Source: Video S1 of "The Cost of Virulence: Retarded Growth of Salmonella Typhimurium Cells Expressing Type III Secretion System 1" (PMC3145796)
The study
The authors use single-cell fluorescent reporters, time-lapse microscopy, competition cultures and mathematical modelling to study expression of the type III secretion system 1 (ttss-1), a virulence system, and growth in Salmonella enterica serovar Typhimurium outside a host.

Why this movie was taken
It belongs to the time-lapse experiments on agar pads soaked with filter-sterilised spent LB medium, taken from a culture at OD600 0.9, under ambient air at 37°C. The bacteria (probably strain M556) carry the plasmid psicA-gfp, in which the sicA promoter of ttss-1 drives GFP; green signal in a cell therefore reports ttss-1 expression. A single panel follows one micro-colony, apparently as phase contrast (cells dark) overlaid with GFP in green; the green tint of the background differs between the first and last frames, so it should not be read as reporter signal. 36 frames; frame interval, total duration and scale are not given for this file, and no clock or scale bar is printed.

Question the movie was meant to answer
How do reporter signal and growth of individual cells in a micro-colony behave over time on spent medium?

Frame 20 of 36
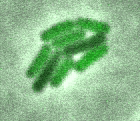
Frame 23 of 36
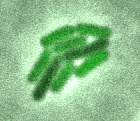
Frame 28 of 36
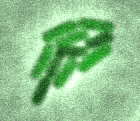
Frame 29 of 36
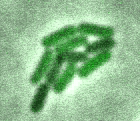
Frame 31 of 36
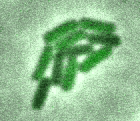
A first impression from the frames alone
Reporter-positive cells almost stop growing while touching dim cells keep growing and divide. Seen: from about frame 19 the six positive cells change in length by a few percent at most and none divides. The dim lineage gains roughly 80% in total length over frames 20-36 and goes from two cells to four. The types touch on one pad, so bulk medium exhaustion cannot explain the split. Established: retarded growth of ttss-1-expressing cells in spent LB is reported from other work (0.26 against 0.96 doublings per hour). Inference: if positive cells grew at about a quarter of the dim rate, they should have gained roughly 15-20% here, so this looks closer to arrest than to slow growth. Pad conditions may deepen the cost, or a shared stress state may both raise ttss-1 and stop growth. Only one dim lineage exists.

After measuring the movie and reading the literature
Cells making virulence genes stall beside growing sisters
In one small Salmonella colony, all six cells that switched on a virulence system stopped dividing and together lengthened by only about 3% in 70 minutes, while their one dim sister lineage grew by about 60-70% and divided; the source paper already plots the missing divisions.

The movie starts from two Salmonella cells. By frame 16 there are eight: six have switched on the sicA reporter and two sisters have not. I fitted a curved capsule to every cell. From frames 20-22 to frames 34-36, 0 of 6 positives divide, all gain less than 10%, and together they lengthen by 2.7%. The dim lineage gains 60-72% and goes from two cells to four. One positive cell still elongates by about 10%, so 'almost stop' is the right wording. The observation is confirmed, for one colony with one dim lineage.

What could not be tested comes next. There is no second movie, no constitutive-GFP control and no mutant on this pad, so the cause is open. The paper's time axis gives 5 min per frame, so the published mean for expressing cells in spent LB, 0.26 doublings per hour, predicts about 23% over these 70 min; none of the six reaches it.

Three measurements count against a simple arrest story. The dim cells brake too, from about 1.5 to 0.46 doublings per hour, and then recover only to 0.78, so contact between the types does not exclude a shared worsening of the pad. Overlay brightness steps up at frames 16-18, just as the positives flatten, leaving room for light damage. And the paper's Fig. 4B shows a brighter colony that keeps dividing, so brightness alone does not predict arrest.

The paper already shows most of the finding. Video S1 is the colony of Fig. 4A, whose lineage tree draws six undivided expressing branches for about 100 min beside two dim branches that divide. The text calls this slower growth. Failure of expressing cells to grow is also in print: a 2021 agar-pad study reports arrest when SPI-1 and flagella are both on. Whether that applies here is inference. The source's Fig. S5 legend says all expressing cells also showed fliC, but its bars suggest about three quarters.

The best reading is the known growth cost of this system at its strong end, on a pad that slows every cell. A shared stress state that both switches on the genes and stops growth remains a rival; the paper's mutant competition and effector-deletion data argue for a real cost, though not on this pad. What is left as new is small: elongation, not only division, nearly stops in these six cells. Measuring elongation in the paper's other 14 switching colonies would show whether that is typical.

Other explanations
1. Shared stress or physiological state raises ttss-1 and stops growth, so GFP marks the stall rather than causing it (about 17%). For: the dim lineage brakes in the same frames. Against: mutant competition and effector-deletion growth in the paper, though not on this pad. Onset order does not decide it: GFP begins to separate at frame 12-13 in two of three mothers while all still grow.

2. GFP burden or light damage in fluorescent cells (about 10%). For: brightness step at frames 16-18 and a bump at 70-75 min in S4B, just before the stall; the paper itself notes a GFP burden. Against: the brighter Fig. 4B cells divide afterwards. The photodamage control is reporter-free cells on fresh LB, a weak one.

3. Crowding or position (about 2%). Against: positives include outer cells with free ends and sides. Not tested further.

4. Measurement artefact (about 1%). Against: the same fit finds dim growth.

Ordinary slow growth at the published mean, 0.26 doublings/h, predicts about +23% over these 70 min; 0 of 6 reach it. A quarter of the dim rate predicts about +15%; 0 of 6 reach that either. Six related cells are not six independent tests, and I do not know the published cell-to-cell spread.

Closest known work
Nearest, PMC3145796 (source, opened): same colony, same contrast, divisions plotted. Left over: elongation length, not measured there.

PMC7909444 (opened): on agar pads, SPI-1 ON Flag ON cells formed no colonies, called growth arrest; singly ON cells divided only after switching off. Same: expressing cells fail to grow beside growing OFF cells. Differs: chromosomal dual reporters, no spent medium stated, flagella measured.

PMC4138020 (opened): spent LB in microfluidics, sicA reporter, 0.96 against 0.26 doublings/h. Same promoter and medium type; differs in flow and slow growth rather than near-arrest.

PMC9017878 (opened in passages): HilD-regulon ON cells grow more slowly and are more stress-sensitive, as separate costs. Differs in imposed stress.

PMC8192010 (abstract opening only): regulation of the growth cost.

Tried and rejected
- Tip-to-tip profiles as an independent check failed for most cells because poles touch. The lower-right positive (39.5 px at frame 20, 40.3 at 36) and the left positive (38.6 at frame 20, 38.9 at 31) gave usable values that agree with no growth; 2 of 4 tried.
- Area of GFP-positive pixels: 2043 px at frame 20, 1904 at 36; agrees with no growth but depends on GFP scaling.
- Fits at frames 9-10 swapped or merged neighbours and are not used; only 11-13 are. Frame 15 also has pair-splitting errors.
- The bottom-middle positive at frames 18-19 (38-40 px) is misfitted into a neighbour, so positive rates for 16-19 are rough.
- My first draft compared an 80-min prediction (+27%) with a 70-min measurement; corrected to +23%.

